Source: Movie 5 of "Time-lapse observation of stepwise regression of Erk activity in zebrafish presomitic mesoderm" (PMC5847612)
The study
The authors express a FRET-based Erk biosensor in living zebrafish embryos and film Erk activity in the presomitic mesoderm (PSM), the tissue that segments into somites, with and without a working segmentation clock.

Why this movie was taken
It is the clock-deficient case, paired with a control movie. The embryo was injected at the one-cell stage with mRNA for the nuclear-localised biosensor and morpholinos against two clock genes, her1 and her7. It was mounted laterally in agarose and filmed by confocal microscopy from about the 8-somite stage at 28.5 °C. Both panels show the FRET/CFP ratio, a readout of Erk activity, in the same embryo: left, 8-colour heat map (red high, blue low); right, 3-colour heat map (red high, white intermediate, blue low). White arrowheads are the authors' marks for the position of the Erk activity border. Z-stacks (8 to 10 planes) were taken every 5 min; the printed clock is hours:minutes, 00:00 to 02:00. No scale bar is seen in the frames checked.

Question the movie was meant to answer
How does the distribution of Erk activity in the PSM change over time when the segmentation clock is disrupted?

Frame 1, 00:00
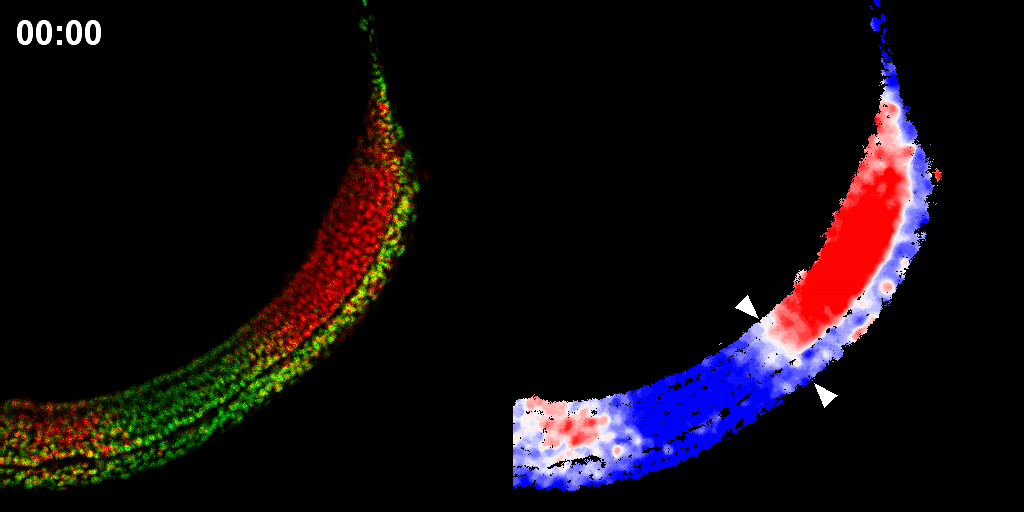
The presomitic mesoderm is turning a posterior growth-factor signal into a decision about where cells may form somites. In vertebrate embryos generally, the tailbud supplies Fgf, which activates Erk and keeps posterior cells immature; as the axis extends, cells leave this influence, Erk falls, and they become competent to segment. Her1 and Her7 are transcriptional repressors that drive the clock by delayed negative feedback. Knocking both down tests whether the clock shapes how the Erk border retreats toward the tail, in steps or smoothly.

At the start, Erk is already strongly polarised. Nuclei in the posterior PSM form a continuous high-activity domain, while those ahead of the arrowheads are uniformly low, so establishing this posterior-high pattern evidently does not require normal her1/her7 function, assuming the knockdown is effective. The transition occupies a narrow band of intermediate values; the display saturates within the high domain, so a gradient there could be hidden. The tissue on the dorsal side, probably neural, has lower, patchier activity, suggesting that the strong response is largely mesodermal. Activity rises again farther toward the head, probably in older paraxial mesoderm, as a separate domain. One time point cannot show whether the border moves.

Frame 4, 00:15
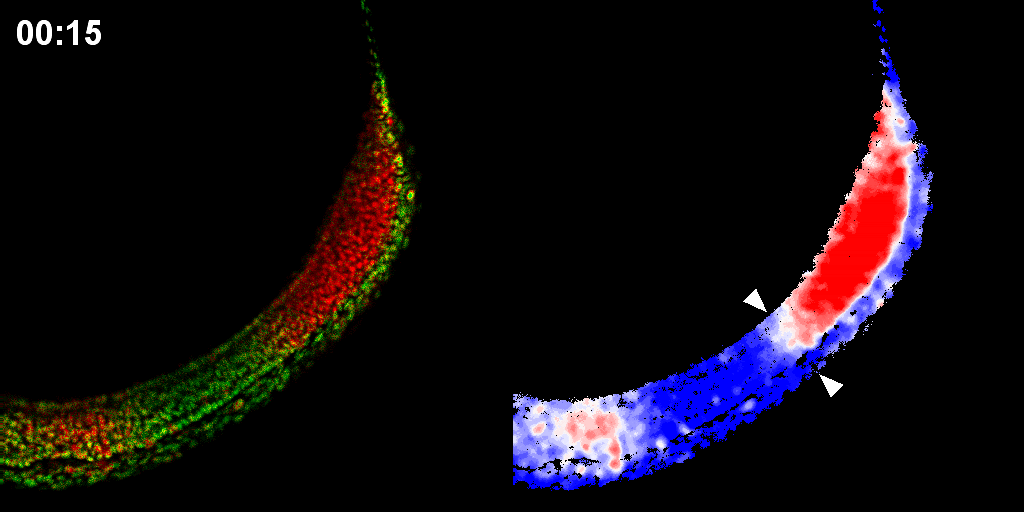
The Erk-on domain is starting to give way at its anterior edge: cells just behind the border are losing Erk activity, so the low-Erk territory gains ground toward the tail. The authors' border marks hold for five minutes, shift tailward by about a quarter of a presumptive somite at 00:10, then hold again. Within the PSM, the strongest activity also draws back, leaving a band of intermediate nuclei where values had been near the top of the scale. These cells are probably receiving less Fgf as the tailbud extends away, with phosphatases then switching Erk off.

Nuclei in the low zone and at the border drift slightly headward over the same minutes, against the movement of the border. The retreat is therefore a change of state passing through cells, not tissue carried tailward. The anterior Erk-positive domain also extends tailward against this drift, so cells at its edge are probably gaining Erk activity.

Fifteen minutes is only about half a normal zebrafish segmentation cycle, so one small shift cannot yet show a rhythm. The probable neural tissue loses some of its scattered active nuclei, so part of the decline is not confined to the PSM. The posterior-high pattern nevertheless persists.

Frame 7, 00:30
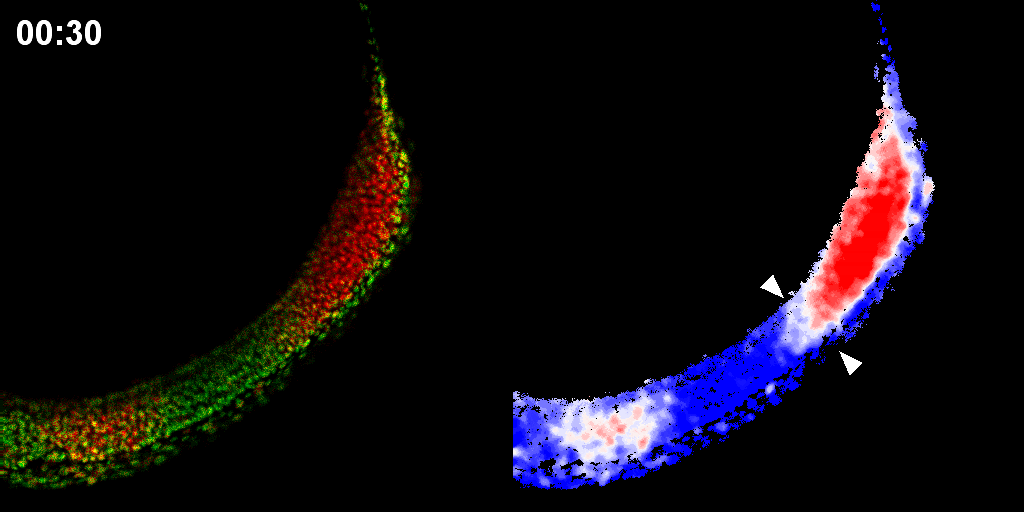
A group of cells at the front of the PSM's Erk-on domain is now leaving it together. The authors' border marks hold until 00:20, then jump tailward at 00:25 and shift again by 00:30, covering about two-thirds of a presumptive somite in ten minutes. The most anterior of the formerly high nuclei drop to intermediate values over the same period. This is a pause followed by a step, even though cells pass through intermediate activity on the way down.

Cells at the border keep drifting headward, so the border crosses more tissue than its movement in the frame suggests. In the authors' cell tracking of this embryo, one border cell marks the front at 00:10 and a different one marks it at 00:30; the two lie one presumptive somite apart. A somite-scale step can therefore occur with her1/her7 knocked down, here after about 20 min. One step cannot show whether the timing is regular.

Activity also weakens a little toward the tail tip and along the domain's flank, so the core shrinks from both ends. Falling Fgf input could contribute, but so could a change in focal depth or biosensor signal. The anterior Erk-positive domain dims while its posterior edge advances tailward against the cell drift, leaving the low zone similar in length.

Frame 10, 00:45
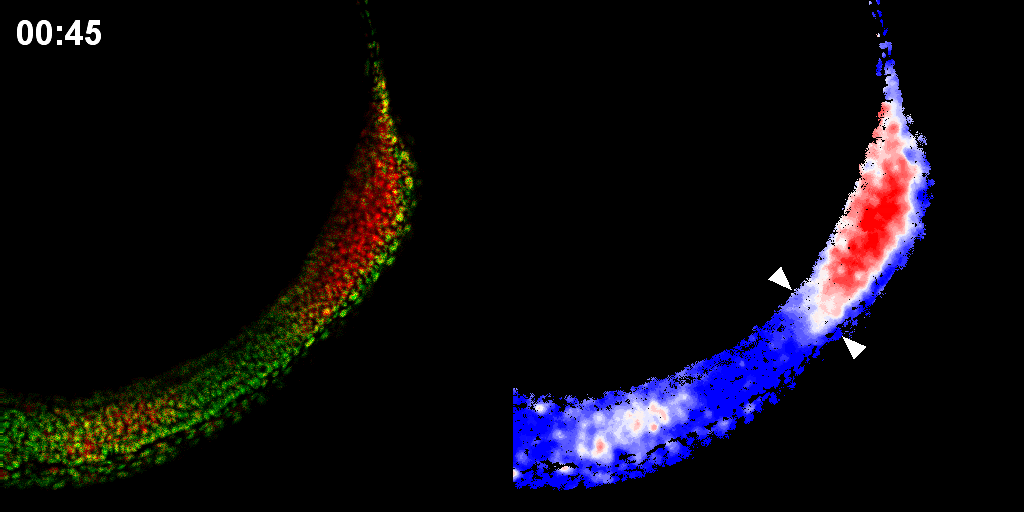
The Erk-on domain is in a slow phase: after the step just before 00:30, cells at its anterior edge drop through intermediate activity a few at a time while the border marks creep tailward in small shifts. Together these cover only about a third of a presumptive somite in fifteen minutes. The alternation of a jump with slow creep is not a simple smooth retreat. It fits a model in which, without the clock, the border alternates between continuous movement and stops because of noise in Erk signalling (PMC6361423).

Behind the border, the once nearly uniform core becomes smaller and patchier, with intermediate spots among strongly active nuclei. Neighbouring cells may be responding unevenly to weakening Fgf input, but the biosensor signal is also fading, and a noisier ratio or shifting focus could look similar.

The anterior Erk-positive domain weakens on its head-facing side while its posterior edge moves tailward about as far as the border. Low-zone nuclei meanwhile drift headward, so shared tissue movement cannot carry either edge. Erk is probably being switched off at one front and on at the other as the PSM matures.

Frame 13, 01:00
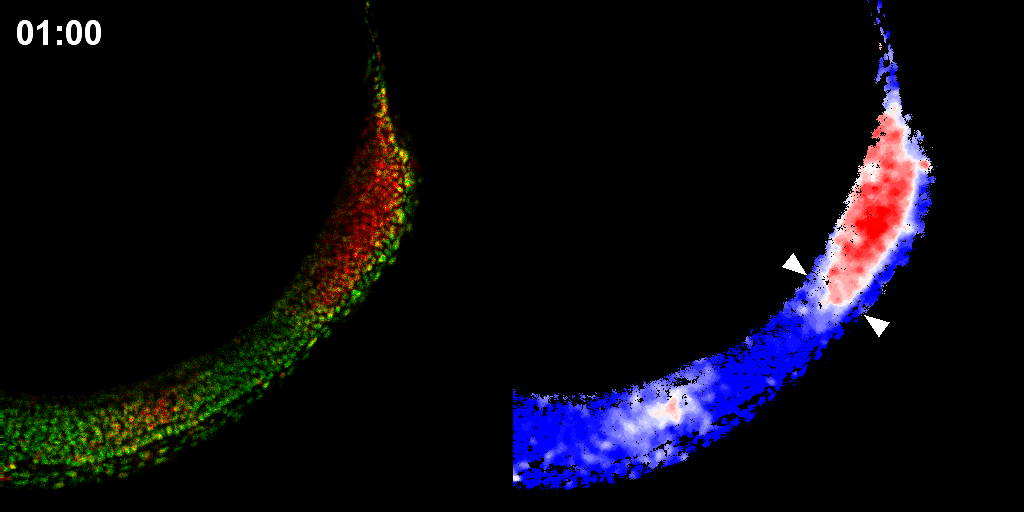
Cells at the front of the Erk-on domain make another collective drop. The border barely moves for five minutes, makes its largest shift over the next five, then moves on by a smaller amount, covering about two-thirds of a presumptive somite in all. The Erk ratio shows the same pause and jump, so the step does not depend only on where the marks were placed. The central part of the transition narrows as its anterior cells go low while cells just behind hold or slightly regain activity.

This jump comes about half an hour after the previous large one, close to a normal cycle, whereas the earlier shifts were spaced more closely. Steps therefore persist with her1/her7 knocked down; whether their timing is irregular needs more of them. Local variation in Fgf input or noise in the Erk switch could set when each group drops.

The tail end fades slightly and then recovers, which argues against the sustained posterior loss suggested earlier. The saturated core nonetheless shrinks toward the domain's centre. The anterior Erk-positive domain condenses toward one weak patch, dimming on its head side while its tailward edge advances against the headward drift of the cells.

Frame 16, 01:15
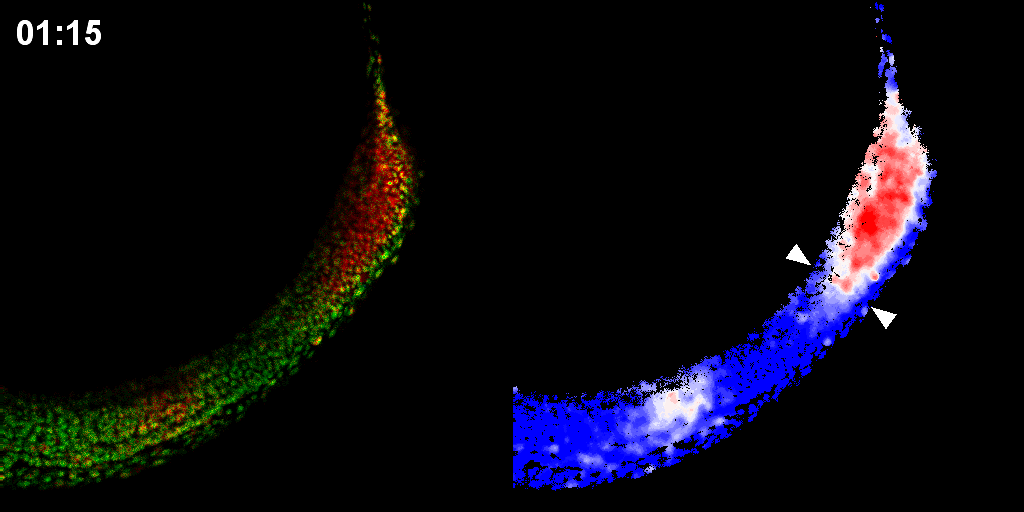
Cells at the front of the Erk-on domain are again losing activity a few at a time, so the transition widens. Highly active nuclei at the anterior edge drop to intermediate values while the authors' border marks stay nearly put for five minutes; the marks then make two small tailward shifts, about a quarter of a presumptive somite in all. One nucleus stays noticeably active among its declining neighbours before fading, consistent with cells differing in when they switch off. The sharpening noted at 01:00 was therefore temporary. This slow phase follows the jump near 00:55, as the earlier creep followed the one near 00:25.

Farther back, activity rises slightly toward the tail tip and along the dorsal flank even as the saturated core fragments. This looks more like redistribution than failing Fgf supply, though a focal change could contribute.

The anterior Erk-positive domain brightens briefly at its centre, then loses that peak. It narrows as its head side dims, while its tailward limit advances about as far as the border, again against the headward drift of low-zone cells. Erk activation is probably spreading into newly maturing cells as older ones switch off.

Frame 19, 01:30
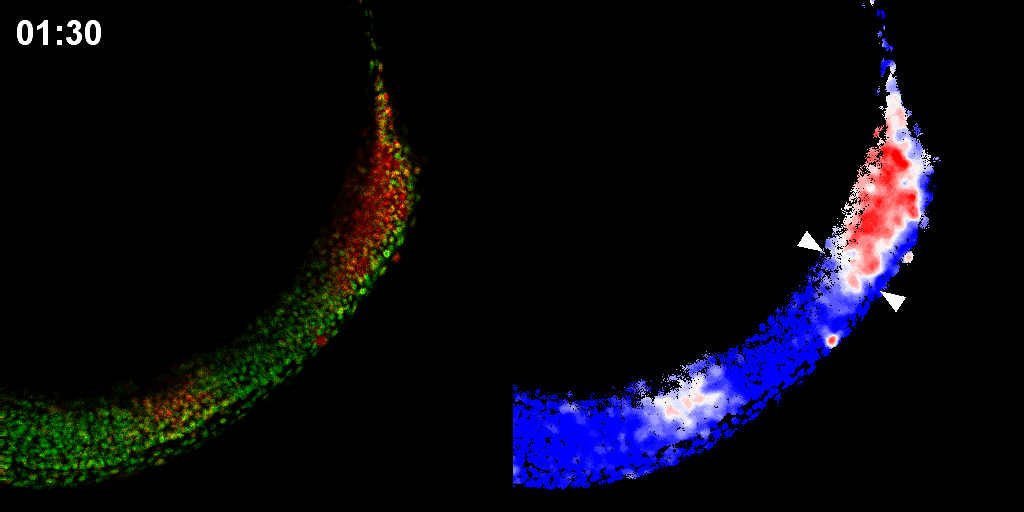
Cells at the front of the Erk-on domain drop together once more: the border pauses, jumps, then pauses again. The authors' marks hold for five minutes, shift tailward at 01:25 by just under half a presumptive somite, then stay put, and the Erk ratio jumps at the same time. This shift is about as large in the frame as single border steps in the control embryo, so it counts as a step. The drop is uneven from cell to cell: an active nucleus persists briefly ahead of the front, among intermediate neighbours, but no longer stands out by 01:30.

A cell at the dorsal edge of the low zone climbs steadily to high Erk activity and stays in place, while tracked mesodermal cells nearby drift headward. It is therefore probably not part of that mesoderm but a superficial or neural cell, possibly stressed or dying.

Behind the front, the core breaks into several strong patches, some nearer the tail. Fgf signalling therefore probably persists, with cells responding unevenly, although ratio noise from the fading biosensor could exaggerate this.

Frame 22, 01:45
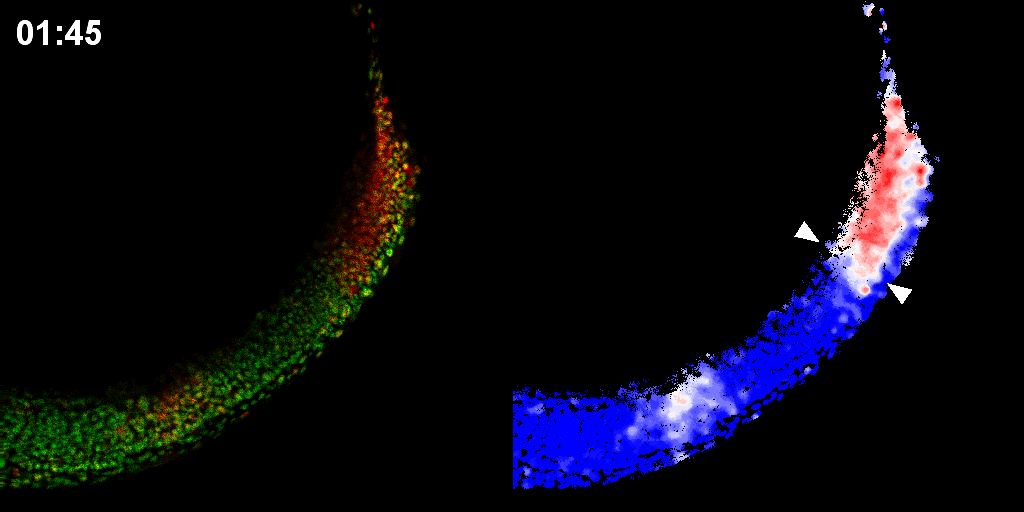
Cells at the anterior margin of the Erk-on domain switch off over a much shorter stretch this time, and the border gains only about a fifth of a presumptive somite. The authors' marks hold for five minutes, shift tailward once by 01:40, then hold again, while intermediate nuclei ahead of them sink to the low state. One dorsal-side nucleus stays active at the very front as its neighbours fade. The shift comes about 15 min after the larger one at 01:25, so both the size and the spacing of the steps now vary, as expected if her1/her7 oscillations normally make them regular. The anterior Erk-positive domain weakens without advancing tailward, so the low zone lengthens slightly as the Erk-on front retreats alone.

The isolated active cell in the low zone falls sharply within five minutes and is indistinguishable by 01:40. That suggests a transient pulse, or a stressed cell leaving the imaged planes.

Farther back, the strong core evens out to more moderate activity, while the tail tip and dorsal flank gain active nuclei. Fgf input therefore probably persists posteriorly, although focal change could contribute.

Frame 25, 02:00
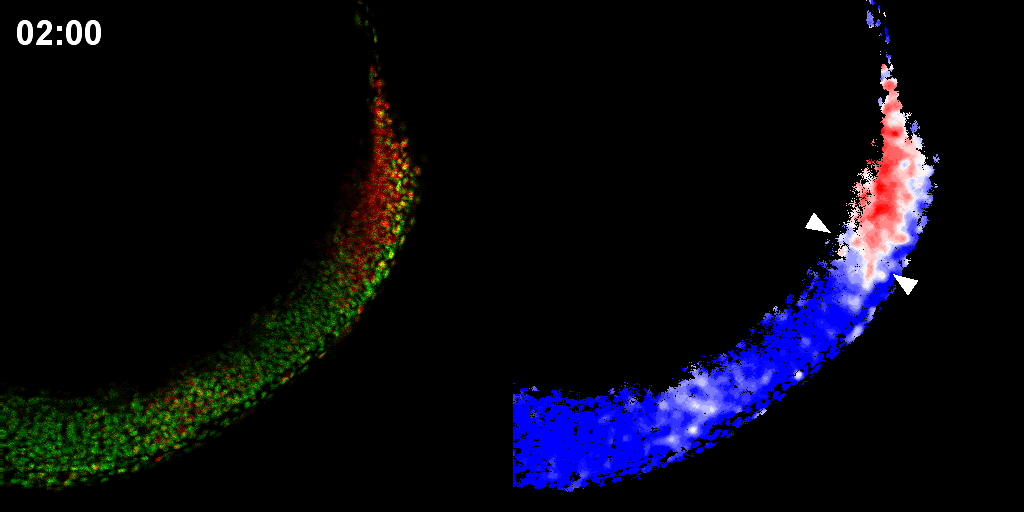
Cells at the front of the Erk-on domain are still switching off unevenly, leaving a ragged margin. The active nucleus at the front is joined by activity behind it, forming a narrow strand that thins and weakens by 02:00, while ventral neighbours drop toward low activity. The authors' marks hold for five minutes, shift tailward by about a quarter of a presumptive somite, then creep slightly.

Behind the front, a narrow part of the core regains fairly strong activity by 01:50, and active nuclei extend farther into the tail tip, so posterior Fgf input probably persists. The recovery is small: almost none of the saturated core seen at 00:00 returns, whereas the control core stays largely saturated. Because the biosensor signal has also faded strongly here, real Erk loss and a degraded ratio cannot be separated. The anterior domain loses its peaks and becomes diffuse, with weak activity scattered into the low zone.

Over two hours, the border has alternated between pauses, creep and steps of unequal size, spaced about 15 to 30 min apart. The control border steps by more nearly equal amounts every 20 to 30 min. Erk loss in steps thus persists with her1/her7 knocked down, but loses regularity, as reported for such embryos (PMC6361423).

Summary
In vertebrate embryos, posterior Fgf activates Erk and keeps PSM cells immature. As the axis extends, cells leave this influence, lose Erk activity and become competent to form somites. Her1 and Her7 normally drive the clock that gives this loss its rhythm. At 00:00 this double-knockdown embryo already has a strong posterior Erk-on domain, a narrow transition and an Erk-low zone ahead of it, with a second, weaker active domain toward the head, where somites form.

Over two hours, about four normal cycles, cells at the anterior margin pass through intermediate activity and go low, and the border retreats tailward in irregular steps with pauses and creep between them. The largest shifts come at 00:25–00:30, 00:55–01:00 and 01:25; smaller ones come at 00:10, 01:40 and 01:55. Nuclei in the low zone and tracked border cells drift headward meanwhile, so the retreat is a change of state passing through cells. The Erk-on domain shortens, and its saturated core shrinks by 01:00 and is patchy by 01:30. Strong activity recovers only slightly by 02:00, though active nuclei then reach farther into the tail tip, so posterior Fgf input probably persists. The anterior domain weakens and becomes diffuse.

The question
With her1/her7 knocked down, the PSM keeps its posterior-high Erk pattern, and the border still retreats in steps, but irregularly. Cells the authors tracked in this embryo show the border on one cell at 00:10 and on another, one presumptive somite farther back, at 00:30. By the marks, later shifts range from about a fifth to two-thirds of a presumptive somite in the frame, 15 to 30 min apart. In the control embryo the border makes nearly equal steps every 20 to 30 min. This agrees with the report that stepwise shifts occur regularly in controls and irregularly in clock-deficient embryos, and with a model in which the clock steadies a noisy Erk switch (PMC6361423). The marks are hand-placed, but the Erk ratio also jumps at 00:55 and 01:25. Knockdown efficiency is not shown, so some clock function may remain, and this is one embryo of each kind.

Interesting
The anterior Erk-positive domain shifts tailward against the headward drift of low-zone cells, then stops advancing after about 01:30. It is probably a second Erk response that cells enter as they mature into somites: the cell marking the border at 00:10 lies within about a somite length of this domain by 02:00. I am confident of the opposing movements, less so of the cause. Following single cells through both fronts, with an Fgf receptor or MEK inhibitor added between them, would test it.

The Erk-on core is nearly uniform at 00:00 but patchy by 01:30, and it loses almost all its saturated area, while the control keeps more than half. Neighbouring cells may have lost coordination without the clock, or the ratio may have become noisier as the biosensor signal fell by about half. Confidence is low. Single-cell traces at matched sensor level, alongside an Erk-insensitive sensor, would test this.

One cell at the dorsal edge of the low zone rises to high Erk activity by 01:30, then is indistinguishable by 01:40. It does not drift with the mesoderm, so it is probably superficial or neural. It could be a stress or death pulse, or a cell leaving the imaged planes. Full-depth tracking with death and tissue markers would identify it.

